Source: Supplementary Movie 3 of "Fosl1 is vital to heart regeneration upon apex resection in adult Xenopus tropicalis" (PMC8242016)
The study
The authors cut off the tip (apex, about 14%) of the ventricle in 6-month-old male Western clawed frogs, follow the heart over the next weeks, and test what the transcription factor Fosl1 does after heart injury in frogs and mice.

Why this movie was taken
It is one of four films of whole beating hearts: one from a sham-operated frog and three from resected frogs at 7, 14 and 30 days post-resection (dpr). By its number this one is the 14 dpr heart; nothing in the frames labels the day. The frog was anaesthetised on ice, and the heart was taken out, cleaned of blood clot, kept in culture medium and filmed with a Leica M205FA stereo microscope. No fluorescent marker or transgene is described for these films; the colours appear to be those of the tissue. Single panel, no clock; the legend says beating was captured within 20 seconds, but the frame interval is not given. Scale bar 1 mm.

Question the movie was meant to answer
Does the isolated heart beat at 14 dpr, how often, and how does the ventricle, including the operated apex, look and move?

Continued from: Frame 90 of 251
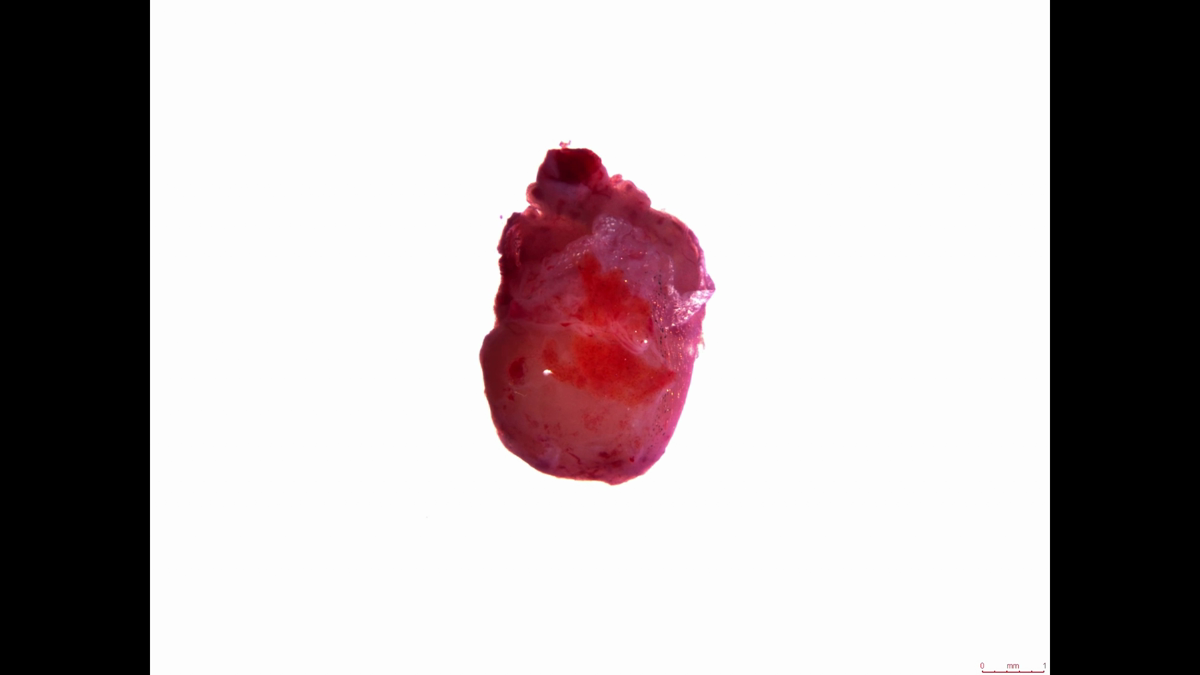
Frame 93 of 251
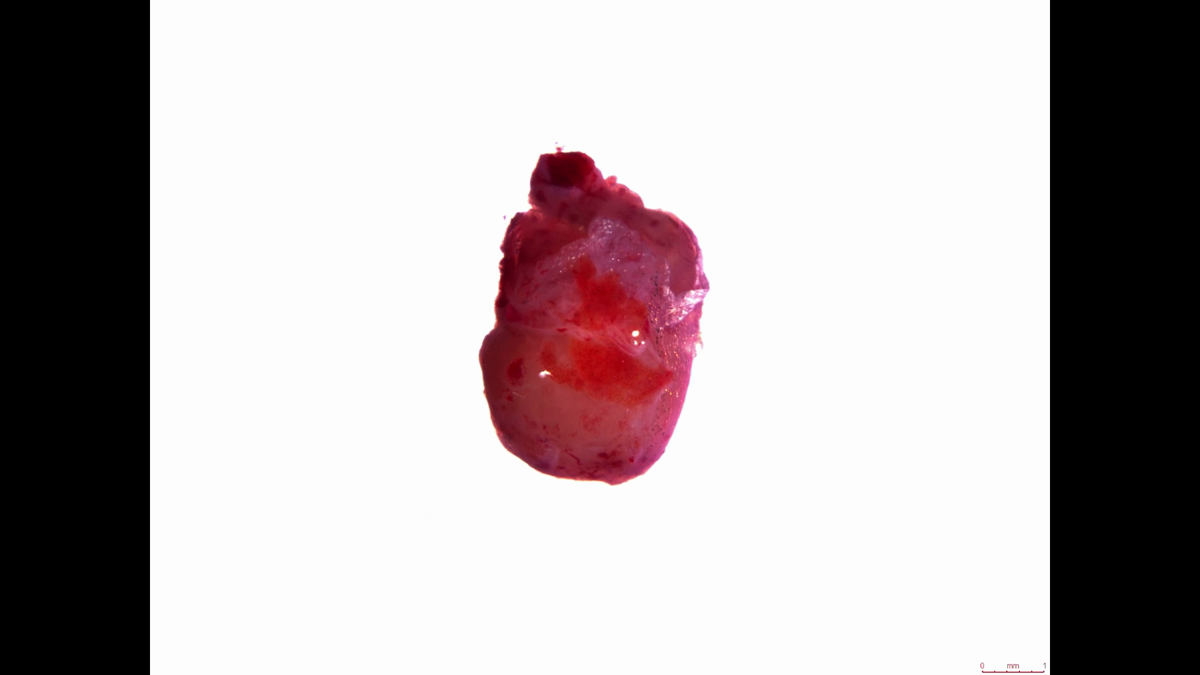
The atria now contract strongly in their fifth beat, after the region near the stump led at frame 90. The atrial margins draw in by roughly 0.05–0.07 mm each. The lobed tissue tucks in on both sides, closing the notch against the atrium, and the stump moves another 0.05 mm toward the ventricle and 0.1 mm sideways. Frames 70 and 73 showed the same two steps by similar amounts, so both the pacemaker interval and the route of activation through the base seem stable from beat to beat.

The middle of the groove is pushed about 0.07 mm toward the apex, and new glints beside it show the junction changing curvature. The ventricle keeps the width it gained while relaxing, again suggesting that most of its visible filling precedes the atrial squeeze. It does not yet narrow, and its operated tip barely moves, as expected while conduction to the ventricle is delayed; in each earlier beat its contraction followed this stage.

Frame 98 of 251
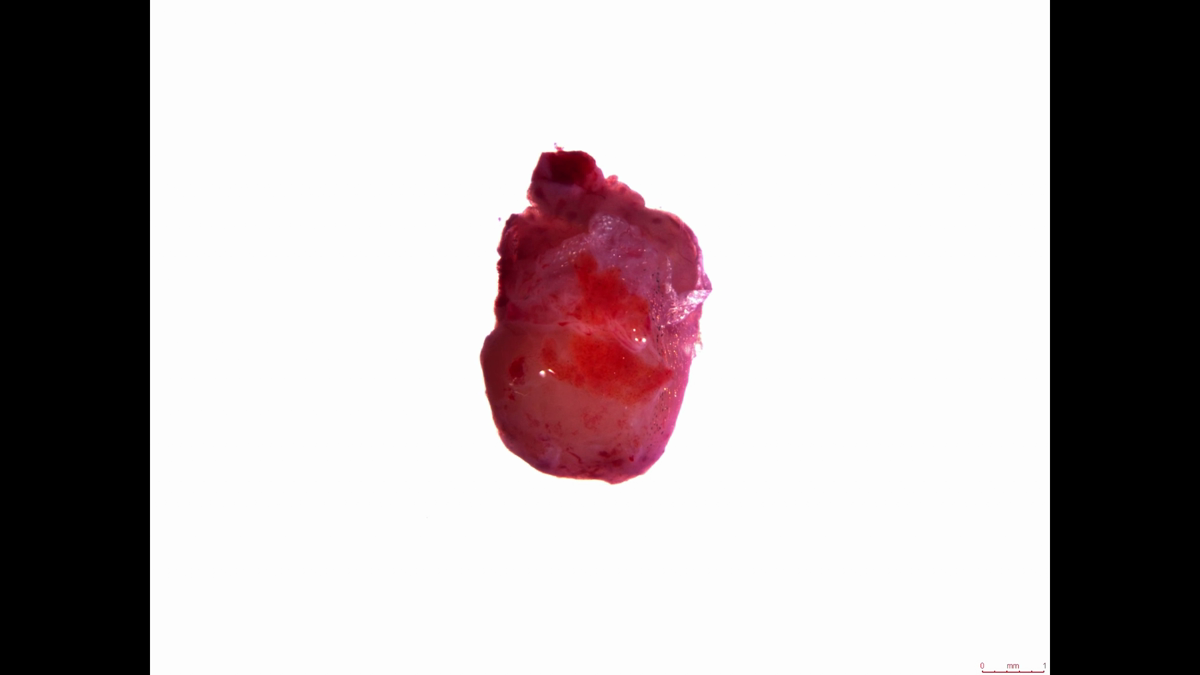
The atria relax and refill after their fifth contraction, and the ventricle contracts again. Up to frame 95 the atria still narrow slightly. By frame 98 both atrial margins have spread outward, widening the atria by about 0.06 mm, and the lobed tissue below the stump has broadened, with the stump end moving little. Atrial recovery had begun by frame 75 in the last cycle but not by frame 95 in this one, so the cycle is again slightly longer than 20 frames.

The ventricle narrows by about 0.045 mm from both sides, its operated tip shifts about 0.02 mm toward the base, and the shoulder's wet wall changes curvature, now for a fifth cycle at this phase. The middle of the groove returns about 0.1 mm toward the base, so the visible upper ventricle lengthens while it narrows. Release of the atrial push can explain the groove, but a circumferential squeeze of the ventricular muscle best explains sides and tip closing in together. The tip is coupled to this squeeze; whether its repaired tissue contracts by itself is not shown.

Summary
The isolated heart drives itself: its pacemaker, probably in the hidden sinus venosus, sets off a regular beat without nerves. One cycle lasts about 20.5 frames, and 12 nearly identical beats run through the 251 frames. In each, tissue near the cut vessel stump starts to shorten, and the atria narrow by about 0.1 mm (3%) and push the atrioventricular groove toward the apex (frames 8–13, 28–33, 48–53, 68–73, 88–95). About five frames after atrial contraction begins, the atria start to refill and the ventricle contracts (frames 13–18, 33–38, 53–58, 75–80, 95–98). The ventricle stays narrow for a few frames and then widens while the atria hold their width (frames 20–28, 40–48, 60–68, 83–90). As it starts to relax, the stump swings outward.

The ventricle narrows by about 0.08 mm (2.4%) in every beat, with both sides converging. The operated tip shifts about 0.03 mm toward the base with it and returns as the ventricle relaxes. Conduction from atria to ventricle did not fail in any beat.

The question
Largely answered. The heart beats regularly, with one ventricular contraction after each atrial one. If the film spans 20 seconds, the rate is about 37 per minute, but the frame interval and the 14 dpr label are unconfirmed. The film holds only 101 distinct images, about eight per beat, so onset times are good to two or three frames in any one beat. The ventricle is rounded and closed, with a blunt tip carrying blood spots and streaks and no visible open wound (frame 1). Its contraction is small but clear. The tip moves with each beat, but its surface cannot tell new muscle from scar, and its movement cannot tell active shortening from a pull by the muscle above. Ejected volume is not measured.

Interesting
1. The ventricle's visible stroke is small, but this need not be injury: in the sham film the ventricle also narrows by only about 2%, and in the 30 dpr film by about 3%, with atrial contraction again leading ventricular narrowing in the sham. Little blood to pump, cooling or viewing angle could limit all of them. Confidence is good for the sizes and low for the cause, with one heart each. Perfuse sham and resected hearts at fixed temperature and filling pressure and measure ejected volume.

2. The region of the operated tip narrows by about 1.3% per beat, against about 2.6% in the middle of the ventricle. Stiffer or less contractile repair tissue would do this, but so could the curved shape of any tip. I am fairly confident of the difference, not of its meaning. Map strain, voltage and calcium over the tip in sham and resected hearts, then stain the same tips for muscle and collagen.

3. The stump swings outward just as the ventricle starts to relax, several frames before the atria contract. This could be the outflow tract recoiling after ejection, or the sinus contracting ahead of the atria. The timing is secure and the tissue uncertain. Film the dorsal side and map activation, or ligate between sinus and atria (Stannius ligature) and see which movements persist.

